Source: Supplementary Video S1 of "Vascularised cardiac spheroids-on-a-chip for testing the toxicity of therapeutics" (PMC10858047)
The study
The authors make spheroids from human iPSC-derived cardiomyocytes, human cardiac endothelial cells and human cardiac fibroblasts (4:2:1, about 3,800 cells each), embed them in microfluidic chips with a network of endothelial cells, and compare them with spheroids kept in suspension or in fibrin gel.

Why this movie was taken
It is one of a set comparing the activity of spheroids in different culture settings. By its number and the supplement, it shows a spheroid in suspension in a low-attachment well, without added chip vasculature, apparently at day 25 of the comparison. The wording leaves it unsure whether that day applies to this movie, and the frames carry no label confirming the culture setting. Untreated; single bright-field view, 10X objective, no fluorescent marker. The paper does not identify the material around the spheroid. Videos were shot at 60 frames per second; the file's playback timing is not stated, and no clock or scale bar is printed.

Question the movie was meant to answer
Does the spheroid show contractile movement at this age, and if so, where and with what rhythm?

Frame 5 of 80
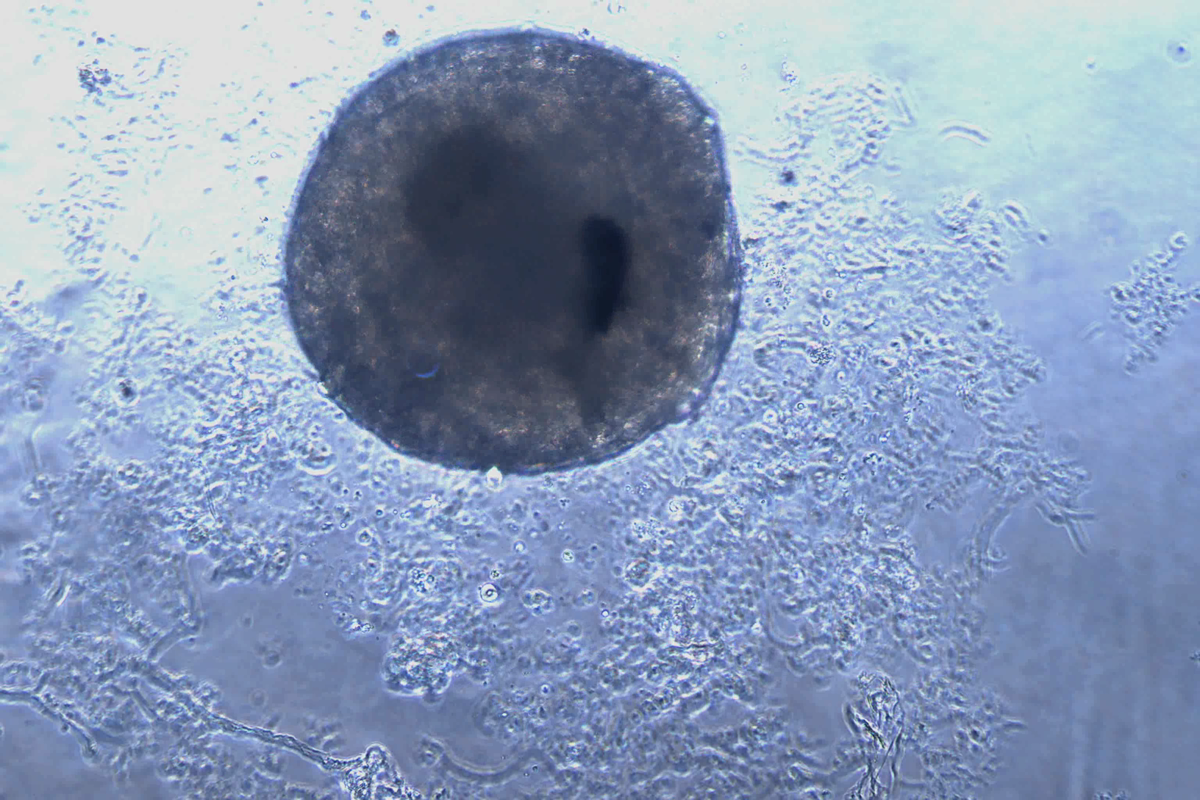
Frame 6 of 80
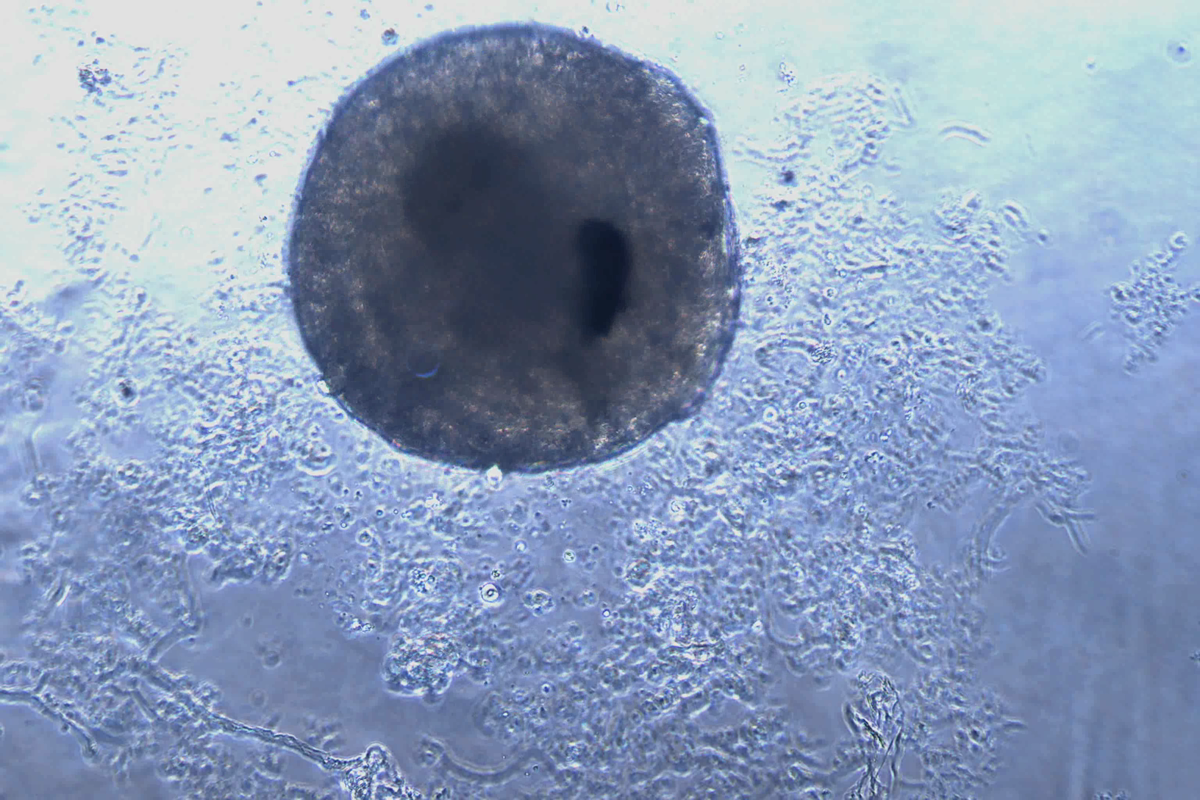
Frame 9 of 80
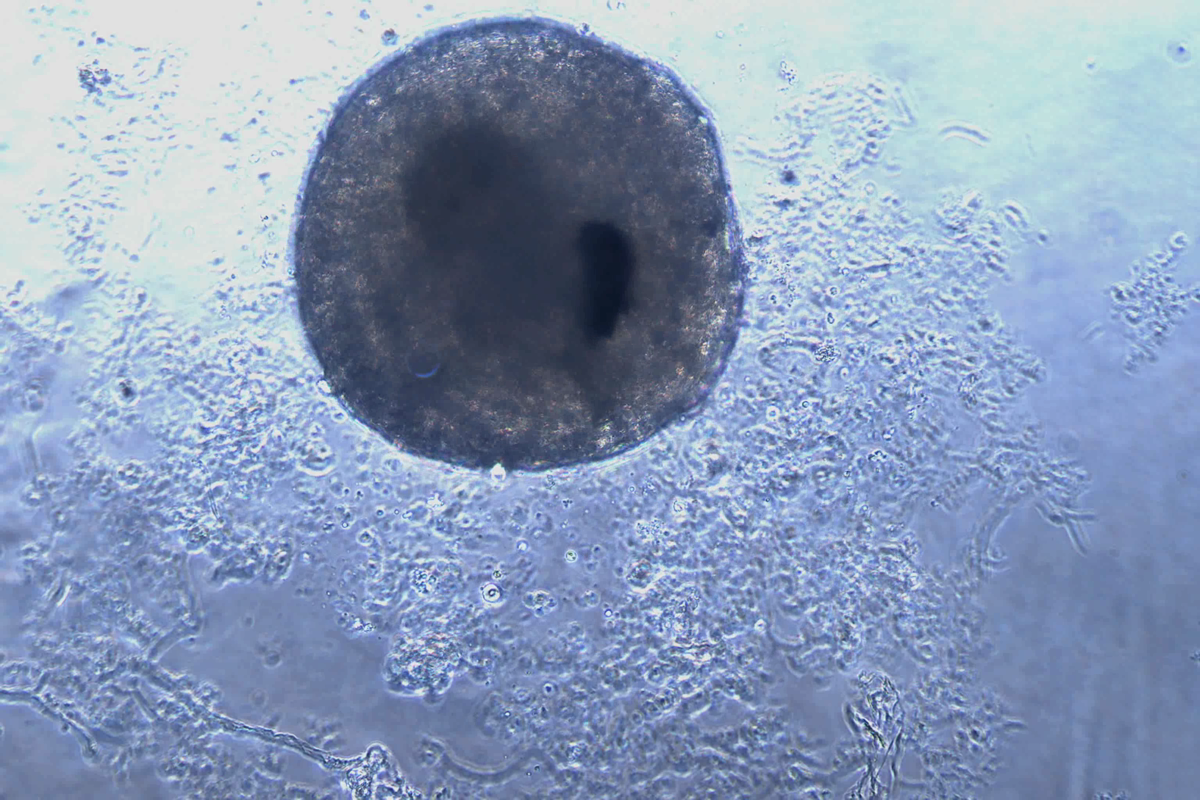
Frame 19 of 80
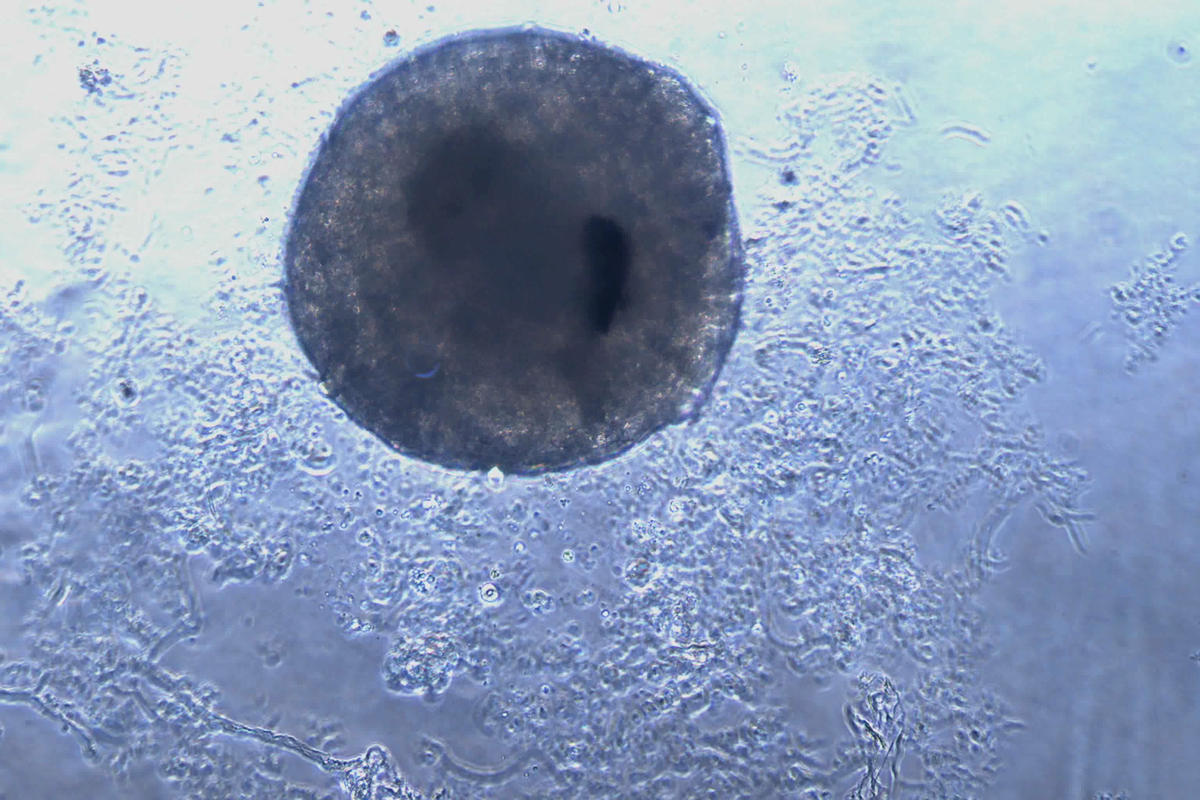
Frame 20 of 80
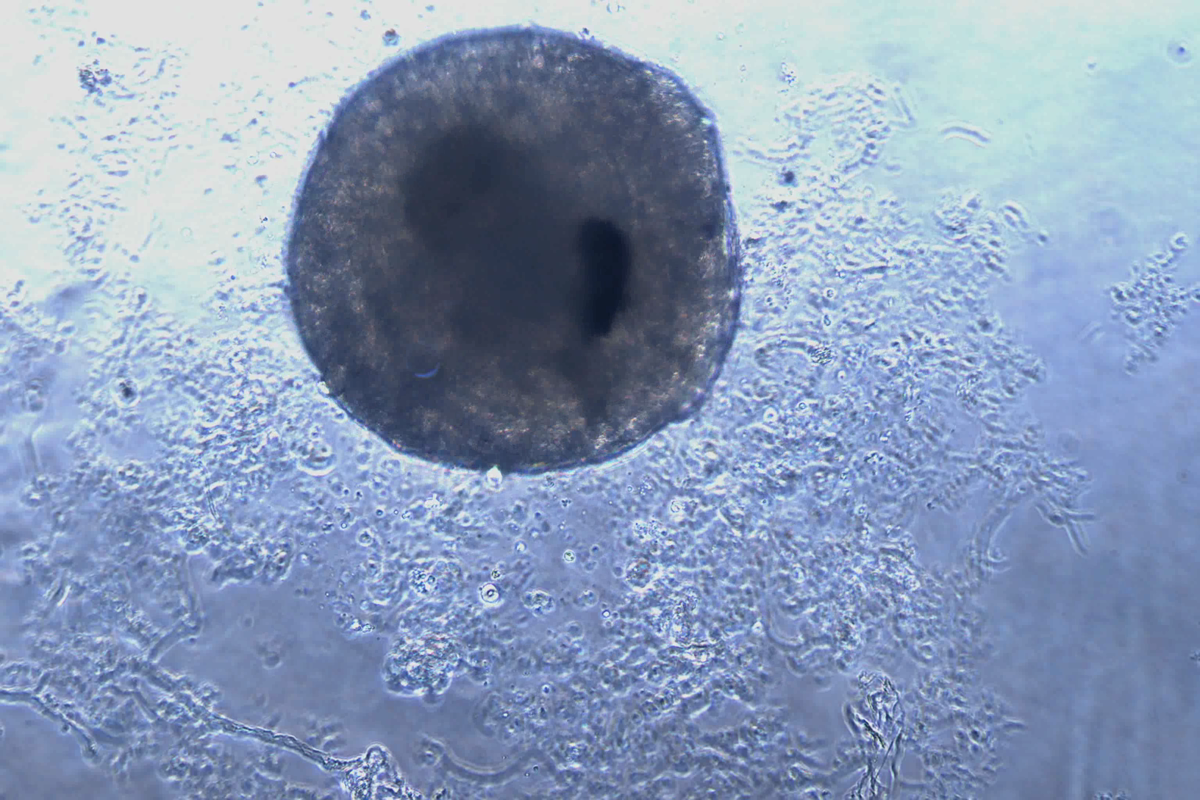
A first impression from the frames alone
Beat interval steps from 10, 10 to 15, 15 distinct frames, a 3:2 ratio, with no visible change in the beat. Seen: full deformations fall at frames 5, 19, 32, 53 and 73. After removing the steady one-in-four repeated frames, the intervals are 10, 10, 15 and 15, while size and pattern of contraction stay similar. Inference: two equal short intervals followed by two equal long ones look more like a switch than random scatter. Candidates are a new lead pacemaker, slower diastolic depolarisation, or a hidden source firing every 5 distinct frames that drives every second and then every third beat. Four intervals cannot separate these, and the clock is unknown. Dropped acquisition frames during rest would mimic a change only if they shortened the apparent early intervals equally.

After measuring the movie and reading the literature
Heart-cell ball slows its beat mid-movie
In one movie of one ball of lab-grown human heart cells, five contractions are seen and the last two of the four gaps between them are about 46% longer than the first two, while the visible contraction stays nearly the same; why it slowed is untested.

Two things could not be tested: why the rhythm changed, since there is no voltage, calcium, temperature or timestamp record, and whether it is a true switch, since there are only four intervals. What is seen is narrower. In one movie of one spheroid, the last two of four beat intervals are about 46% longer than the first two.

The spheroid contracts as a whole five times. After removing copied frames, the intervals are 10, 10, 15 and 15 distinct frames. One removed frame, 49, is an uncertain copy hidden on a codec key frame; keeping it makes the third interval 16. Sub-frame timing gives about 10.5, 10.1, 14.9 and 15.0, so the integers and the 3:2 ratio are partly rounding.

Background drift is a second clock. It roughly doubles in the long intervals, in both regions measured. This argues against equal true intervals distorted by lost frames. But it gives a ratio near 1.8, not 1.46, so drift is not even and cannot fix the ratio.

The contraction changes little. Peak motion maps correlate at least 0.98 in beats 2 to 5, although beats 4 and 5 are about 6-9% larger than beat 2 at similar sampling phase. The earliest motion is at the lower-right rim in 3 of 5 beats (2, 4 and 5; r 0.93-0.98), on both sides of the step. Beat 3 was at noise and beat 1 was caught too late. Late in the long rests no patch moves more than 0.09 px beyond drift, apart from key-frame effects, against 0.28 px at the faintest detected onset. A blocked beat in the relaxation tail, or one without movement, would be missed, and rim motion may mark attachment, not electrical origin.

The step is absent in both other measurable movies: S9 (5 intervals, CV 0.07) and S3 (9 intervals, CV 0.06), against 0.22 here. Three opened movies gave no usable signal. No second day-25 suspension movie exists, so age, setting and individual variation cannot be separated.

The authors counted beats per minute and plotted daily means; day-25 suspension rates are low and scattered. The figures opened (6, 7, S9) and the supplementary text show no beat intervals.

The nearest paper opened, PMC6773847, shows spontaneous variability in human clusters; rodent cultures show pauses and pacemaker shifts. What is left as new is a single example without a mechanism. Ordinary slowing by the same driving region is the best guess, at about 55%.

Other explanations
Shift to another lead pacemaker (about 18%). For: frequent site shifts in murine and rat monolayers (PMC9541716, PMC4452796). Against: same earliest motion in 3 of 5 beats, on both sides of the step. Limit: that spot is at and beyond the rim and may only mark attached material being pulled; a shift inside the thick tissue could be missed.
Hidden source every 5 distinct frames, 2:1 then 3:1 (about 8%). For: ratio near 1.5. Against: units are 5.24, 5.05, 4.96, 4.99; no local motion at the +10 position of the long intervals (frames 46 and 66, at most 0.06 px). Limit: the +5 position falls in the relaxation tail (frames 39 and 59, 0.12 px), so a small event there could be hidden, and an electrically active but mechanically silent source is not tested.
Uneven acquisition (about 9%). For: drift is not uniform, and frames lost during contraction would be masked. Against: early intervals contain about half the drift of late ones, and no rest step is large enough for five missing frames. No timestamps exist to settle it.
Handling, cooling or light (about 10%). For: the field drifts throughout. Against: a gradual effect would not give 10.5, 10.1, 14.9, 15.0. Not testable here.

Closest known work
Nearest: PMC6773847 (opened, passages): spontaneous beat-rate variability in 21 human ESC and 19 human iPSC beating clusters on electrode arrays; mean CV 0.02-0.03, mostly ellipsoid Poincare plots. Same: untreated human clusters vary beat to beat. Differs: electrical, smaller CV, no step in the passages read. Left as new: one example of a step-like 46% lengthening in a mixed-cell spheroid, with no mechanism.
PMC4452796 (opened, passages): rat monolayers, variable intervals and occasional pauses between faster bursts.
PMC9541716 (opened, passages): murine monolayers, abrupt shifts of initiation site; here no shift seen in 3 of 5 beats.
PMC8178324 (opened, passages): interval mean and CV of hES clusters by video; aimed at synchronisation.
PMC6403385 (abstract only): interval correlations in human iPSC aggregates.

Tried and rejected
Key-frame refreshes as real motion: explained by the codec. Whole-frame difference as a beat signal: contaminated by drift, replaced with drift-corrected projection and tile tracking. Frame 29-to-31 map for beat 3 onset: at noise, not used. Principal-component peaks in S2, S10 and S11: slow drift or key frames, not treated as beats. Early S9 beats weak under drift, so checked with and without the first 30 frames. Exact 3:2 ratio: rejected as rounding. Absolute beat rate: not calculated, clock unknown.

